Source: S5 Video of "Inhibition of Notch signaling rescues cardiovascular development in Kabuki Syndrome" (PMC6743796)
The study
Kabuki Syndrome is a human congenital disorder often caused by mutations in KMT2D, a histone methyltransferase. The authors made zebrafish kmt2d mutants by CRISPR/Cas9 and examined their development, including the heart and blood vessels.

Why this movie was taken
It is the wild-type control for a kmt2d zy59 mutant filmed in the same way (S6 Video). The embryo carries tg(kdrl:GFP), which labels endothelium and endocardium green. It was anaesthetised, mounted in 0.6% agarose and imaged live overnight by confocal microscopy, from 3 to 4 days post fertilization. One panel, lateral view, head toward the left, at the level where the aortic arches develop; vessels are not labelled in the frames. There are 60 frames and no printed clock. Methods give one image every 20 min for 12 h, which does not fit 60 frames, so the interval is uncertain. Scale bar 100 µm.

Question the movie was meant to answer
How do the vessels and endothelial cells of the aortic arch region behave over this period in a wild-type embryo?

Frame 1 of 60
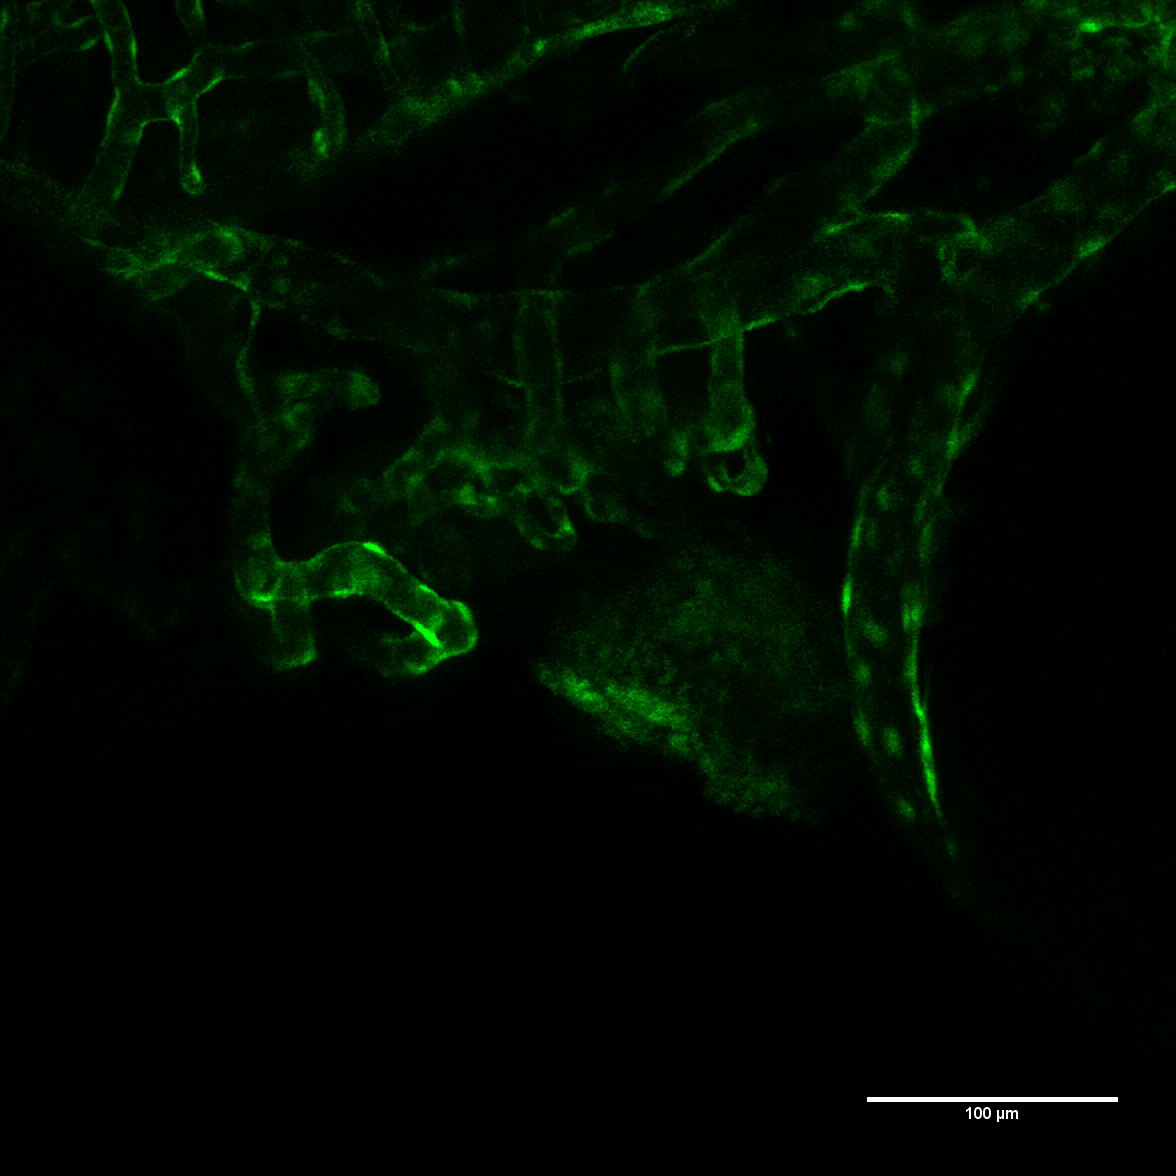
The aortic arches are paired arteries that carry blood pumped by the heart through the pharyngeal arches to the lateral dorsal aortae, supplying the head and trunk. In zebrafish, the posterior arches later supply the gills. Here kdrl:GFP marks the endothelium that lines these vessels and the endocardium inside the heart; blood and muscle are unlabelled.

At about 3 days, the main circuit is already built. Several short, parallel tubes, probably posterior arch arteries, descend behind the head. A much wider longitudinal vessel crosses their dorsal ends; because it opens into the top of the common cardinal vein, it is probably the primary head sinus draining the head, overlying the arches, rather than the dorsal aorta that receives them. The arches' paired endothelial walls flank dark lumens, so they are tubes rather than solid cords. Their ventral ends carry small loops and blunt tips, suggesting that remodelling is still under way there. Farther forward, a hooked, branched vessel probably belongs to the mandibular arch or its opercular branch. The wide vein behind the heart is most likely the common cardinal vein, its wall dotted with endothelial cell bodies. The heart appears only as a smear, as expected if it beats during the scan.

This wild-type record will show how endothelial cells normally extend, connect and reshape these vessels, as a baseline for the kmt2d mutant. One frame cannot establish flow or which tips are growing.

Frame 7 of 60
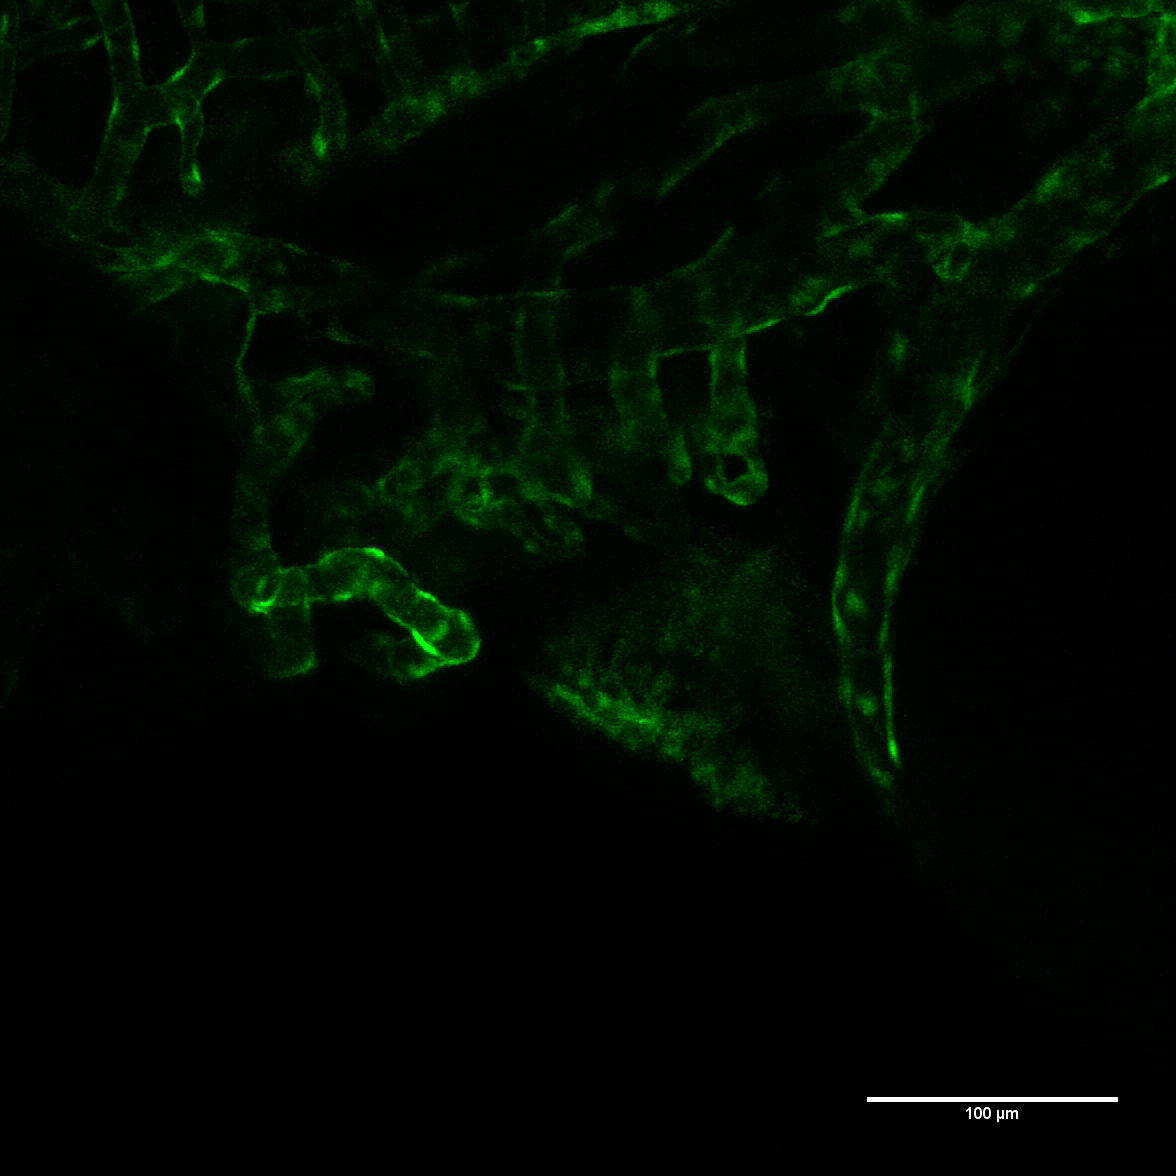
The common cardinal vein, which returns blood to the heart, is narrowing while it is drawn forward and dorsally. Both walls move toward the head, but the rear wall moves about twice as far as the front one, so the vessel slims from roughly 27 to 22 µm at mid-length, and more than that lower down. Its endothelial cell bodies keep their order and are carried about 10-14 µm dorsally, along with the visible lower end, so the cells are probably shifting with the wall rather than being lost. This vein is known to shrink as the embryo grows out over its yolk; here, a shift of the yolk or heart region clearly contributes to the displacement, though it does not by itself explain the narrowing.

At the most posterior arch visible, the ventral endothelium rounds into a ring around a clearer dark opening, and the neighbouring blunt tip becomes a more distinct, elongated sprout. This supports local remodelling, though the ring could be a looping vessel or an opening lumen. The wide head vein and mandibular-region vessels hold their pattern, and the heart stays motion-blurred, consistent with continued beating.

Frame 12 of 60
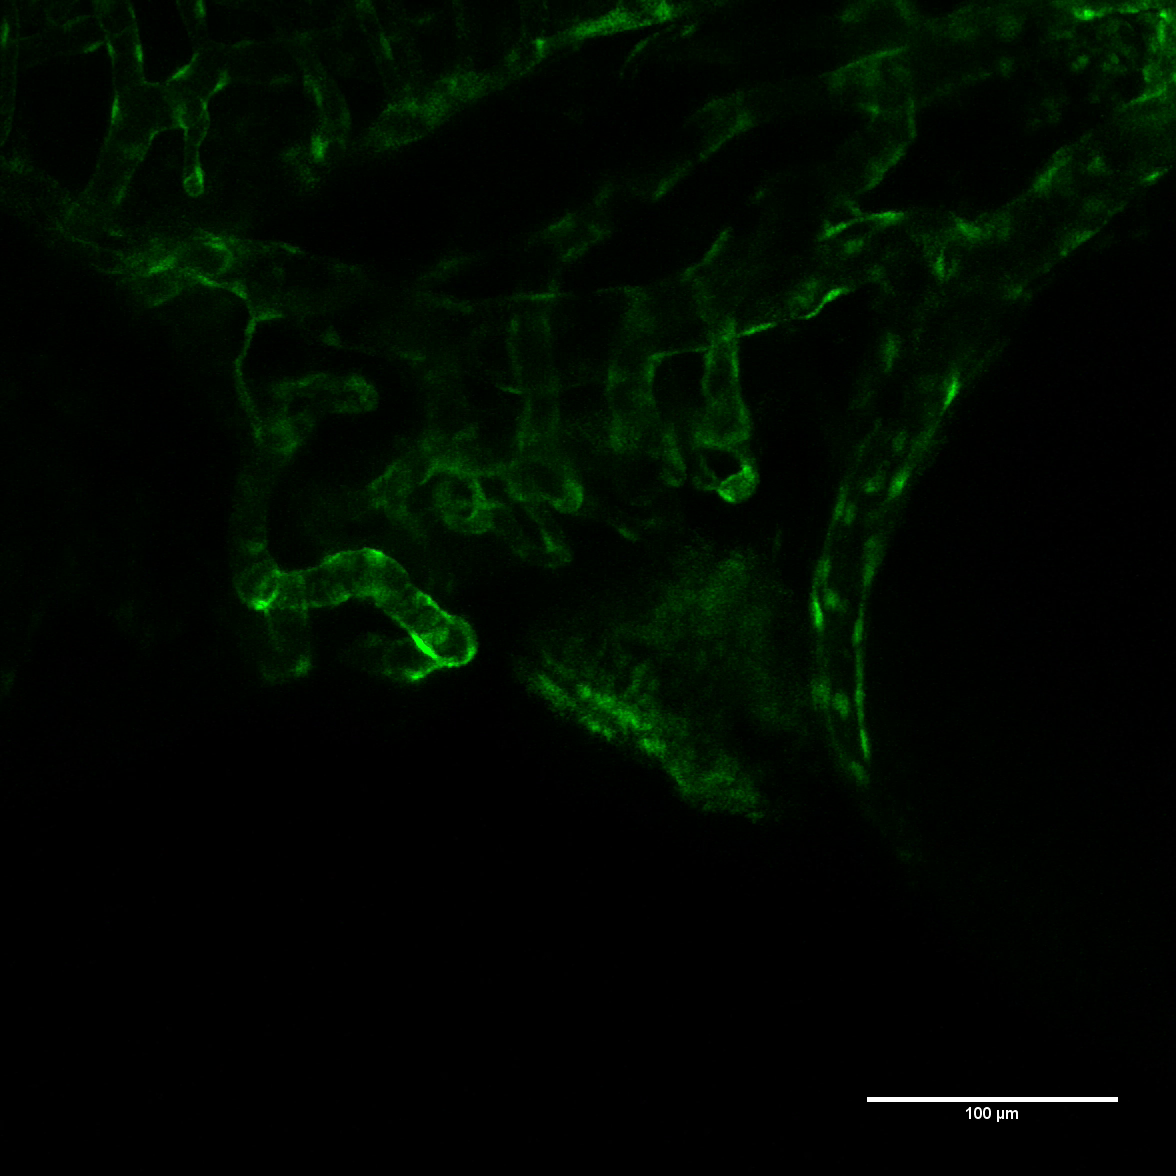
The heart region and common cardinal vein are moving forward together relative to the arches, while the vein goes on narrowing. The vein's endothelial cell bodies at and below mid-length travel about 10 µm toward the head, and the blurred endocardium moves by a similar amount, while the mandibular-region vessels stay nearly in place. The rear wall moves farther than the front, about 12 against 8 µm at mid-length, so the vein slims from roughly 22 to 18 µm; its lower end hardly retreats dorsally. Bulk tissue movement, perhaps with the changing yolk, is therefore most of the displacement, with true narrowing of the profile on top of it.

The arch endothelium keeps reshaping locally. In the most posterior arch, the front side of the ring thins while signal concentrates on its ventral-rear side, suggesting that endothelial cells are redistributing around the opening. Farther forward, the ventral ends resolve into clearer loops around dark centres, and the short blunt branch above the mandibular vessel gains a walled outline. Lumens may be opening, though a small focal shift could also reveal them. The neighbouring sprout does not lengthen further and becomes fainter, so its earlier extension was not sustained.

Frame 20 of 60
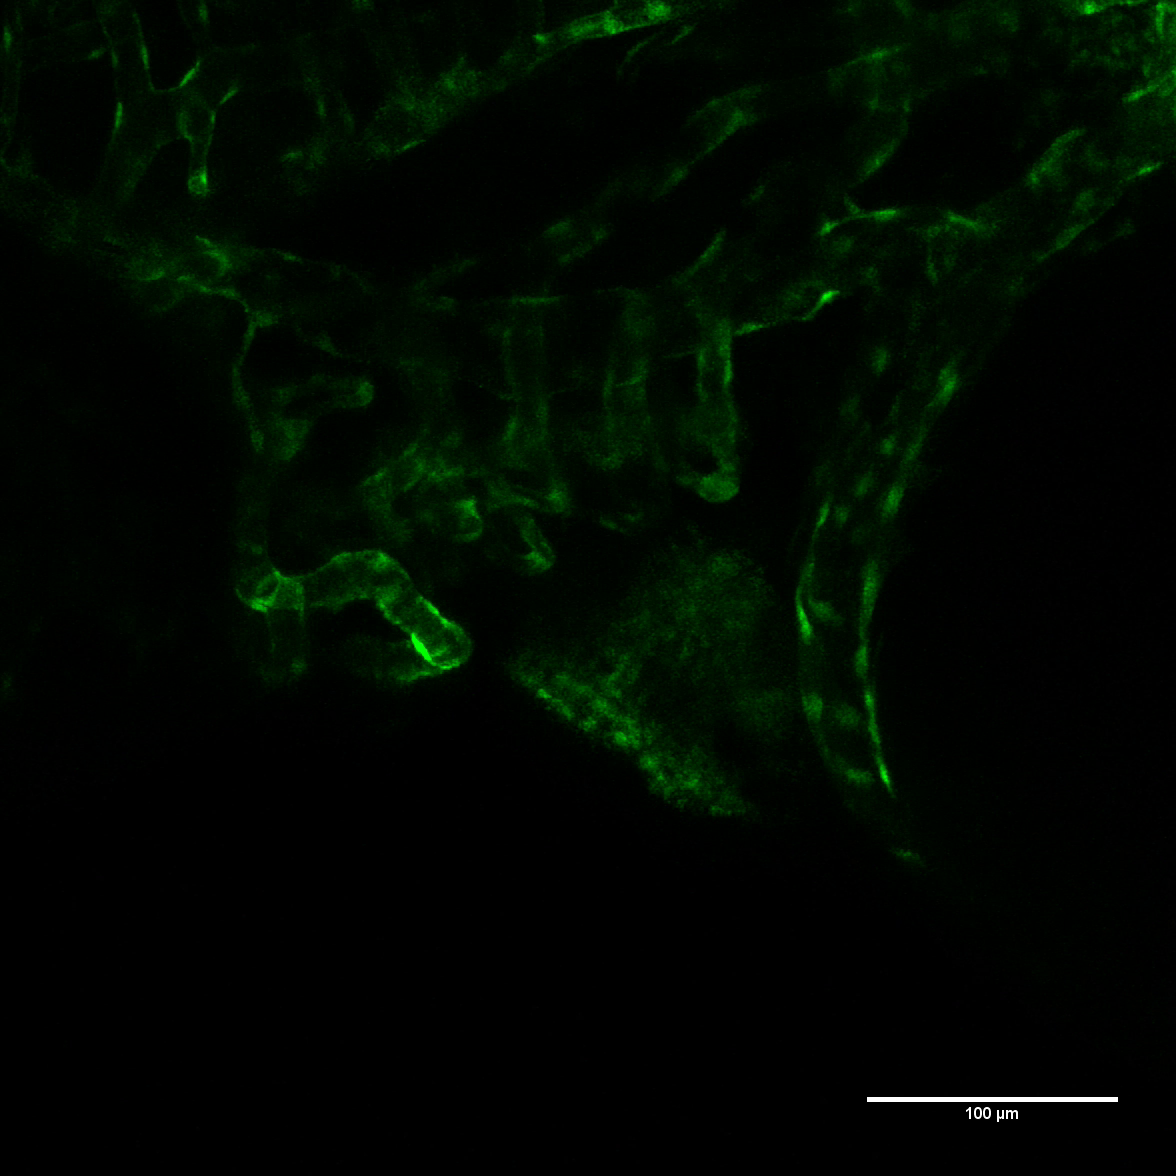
The common cardinal vein stops narrowing and begins to widen. Its rear wall keeps moving headward only until about frame 14, then reverses and moves back, while its front wall continues toward the head. The mid-length vein widens from roughly 18 to 25 µm, and the ventral part from roughly 15 to more than 20 µm, mostly in the later frames. Endothelial cell bodies follow the nearest wall: those at and above mid-length still shift headward, whereas those near the ventral end turn tailward. Movement of the whole vein in one direction cannot do this, so the vein is probably distending, or its wall is turning to present a broader face. Another patch of endothelium also appears beyond its former lower end.

The ventral ends of the posterior arches shift forward by about 5-7 µm, while the mandibular-region vessel barely moves. In the most posterior arch, the front of the ring fades and endothelial signal forms a rounded cap below a smaller dark opening; the sprout beside it has faded from view. A more anterior loop also loses its closed outline, whereas the short branch beside it becomes a clearer blunt tube. Endothelial rearrangement probably contributes, but these mixed changes could also come from a changing depth of view, so they do not establish lumen opening or closure.

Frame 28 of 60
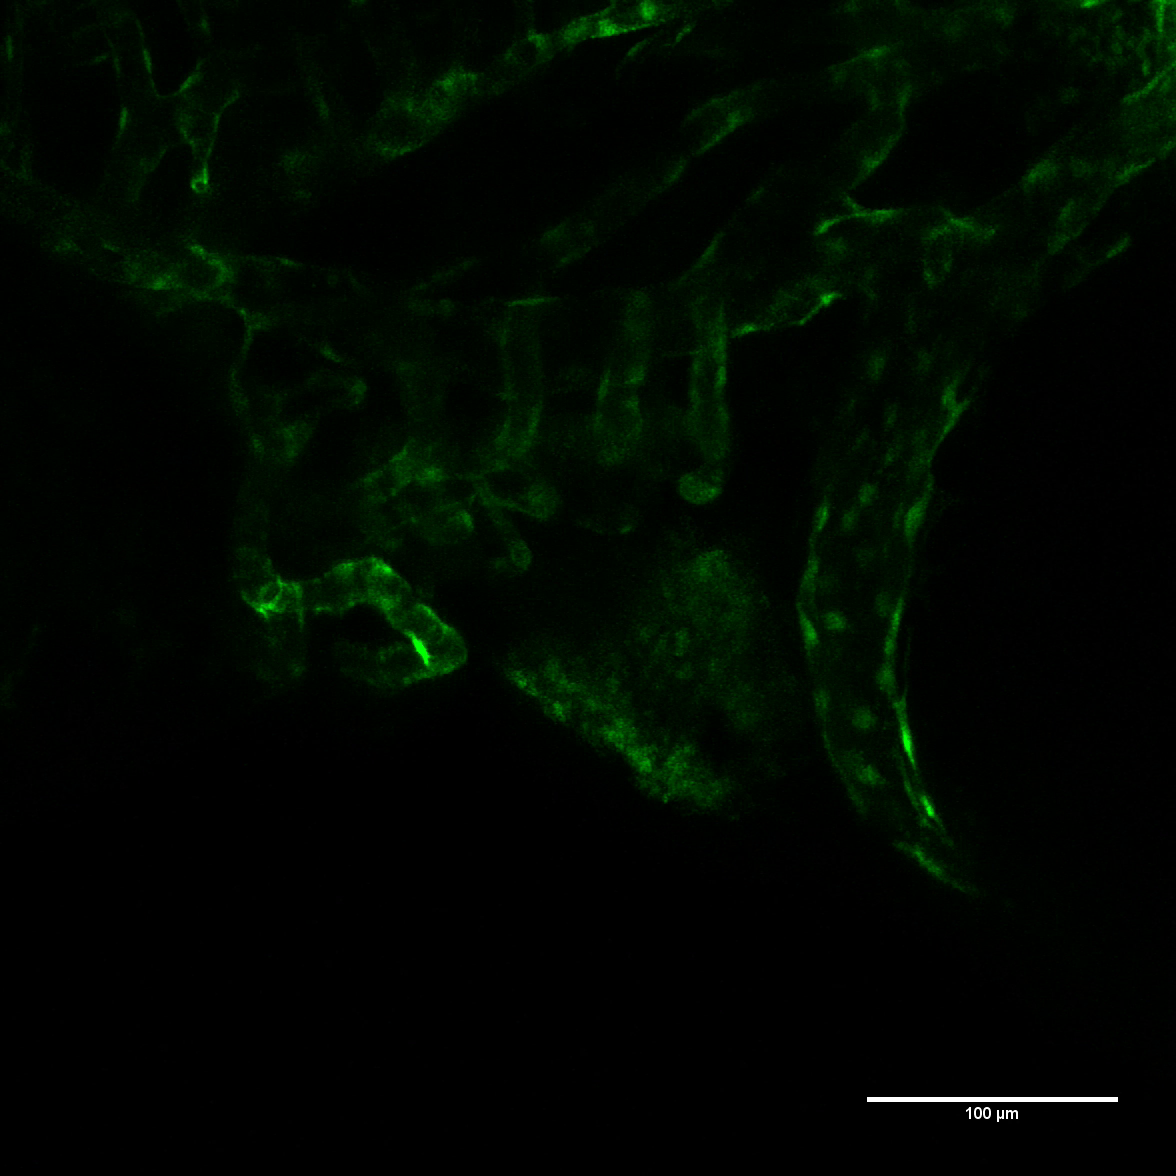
The common cardinal vein keeps broadening, now almost entirely by its rear wall moving back. Its front wall holds position at mid-length while the rear wall retreats by 10-12 µm, taking the vein there from roughly 25 to 36 µm. The heart's ventral edge meanwhile stays put or edges forward, so simple bulk translation cannot explain this. The vein may be distending as its wall rearranges, but an oblique tube turning toward the viewer would also look wider. From about midway, the lower rear wall resolves into two closely spaced lines, perhaps overlapping endothelial cells or two parts of a curved wall, and more endothelium appears beyond its ventral end.

In the most posterior arch, the front rim of the opening above the ventral cap fades gradually. A dark opening is still visible at frame 25, but by the end it is no longer enclosed, leaving a slimmer tube ending in a rounded bulb about 6 µm farther forward. The neighbouring anterior loops likewise become small, rounded tips. This suggests compaction or bending of the ventral endothelium rather than sprouting, though the mandibular vessel's changing profile at its bend shows that the view of these vessels is shifting too.

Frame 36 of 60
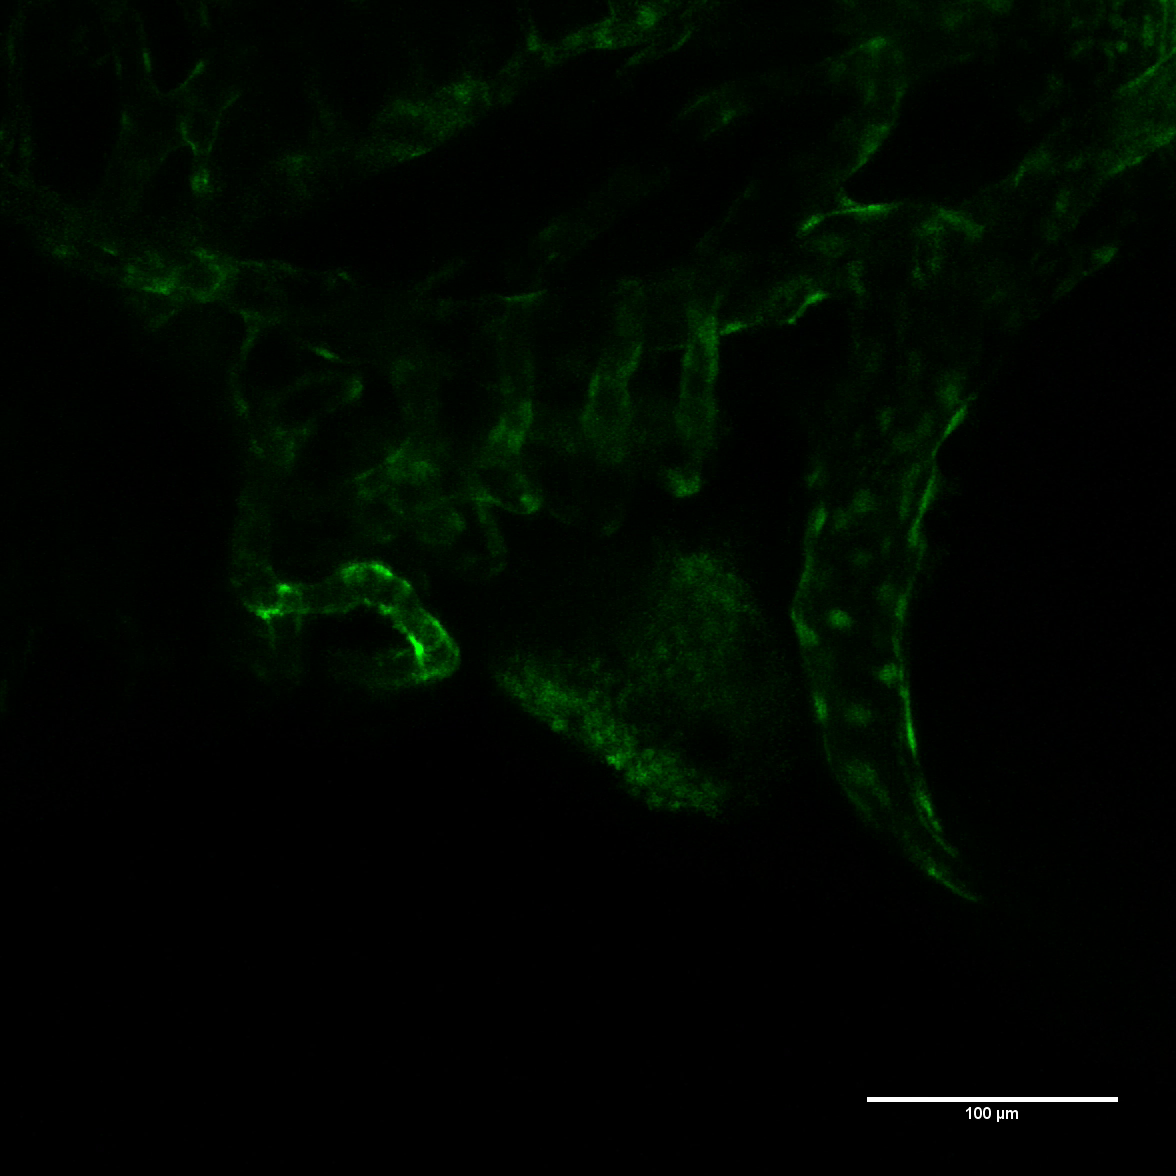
The common cardinal vein is still broadening, but more slowly, and its endothelium now reads as one continuous sheet. At mid-length the front wall edges headward by about 2-4 µm and the rear wall moves slightly back, widening the vein from roughly 36 to 41 µm. Cell bodies on its face keep their spacing, while one that lay against the rear wall now sits inside it. That suggests more of the vessel's face is being exposed, by distension or by a turning wall. The separate endothelium noted beyond its ventral end now joins the front wall, so it was probably part of this vein.

The most posterior arch carries its tip about 8 µm forward. Its bulb shows a dark centre around frames 30-34, so it is hollow at least briefly, then shrinks to a compact cap without sprouting. The arch ahead shows clearer paired walls around a dark lumen. The head vessels above and the mandibular vessel's lower limb dim at the same time, so loss of signal through depth or bleaching limits what can be read from fainter vessels. The endocardium stays blurred, consistent with continued beating, and its rear border draws headward by roughly 9 µm, away from the vein.

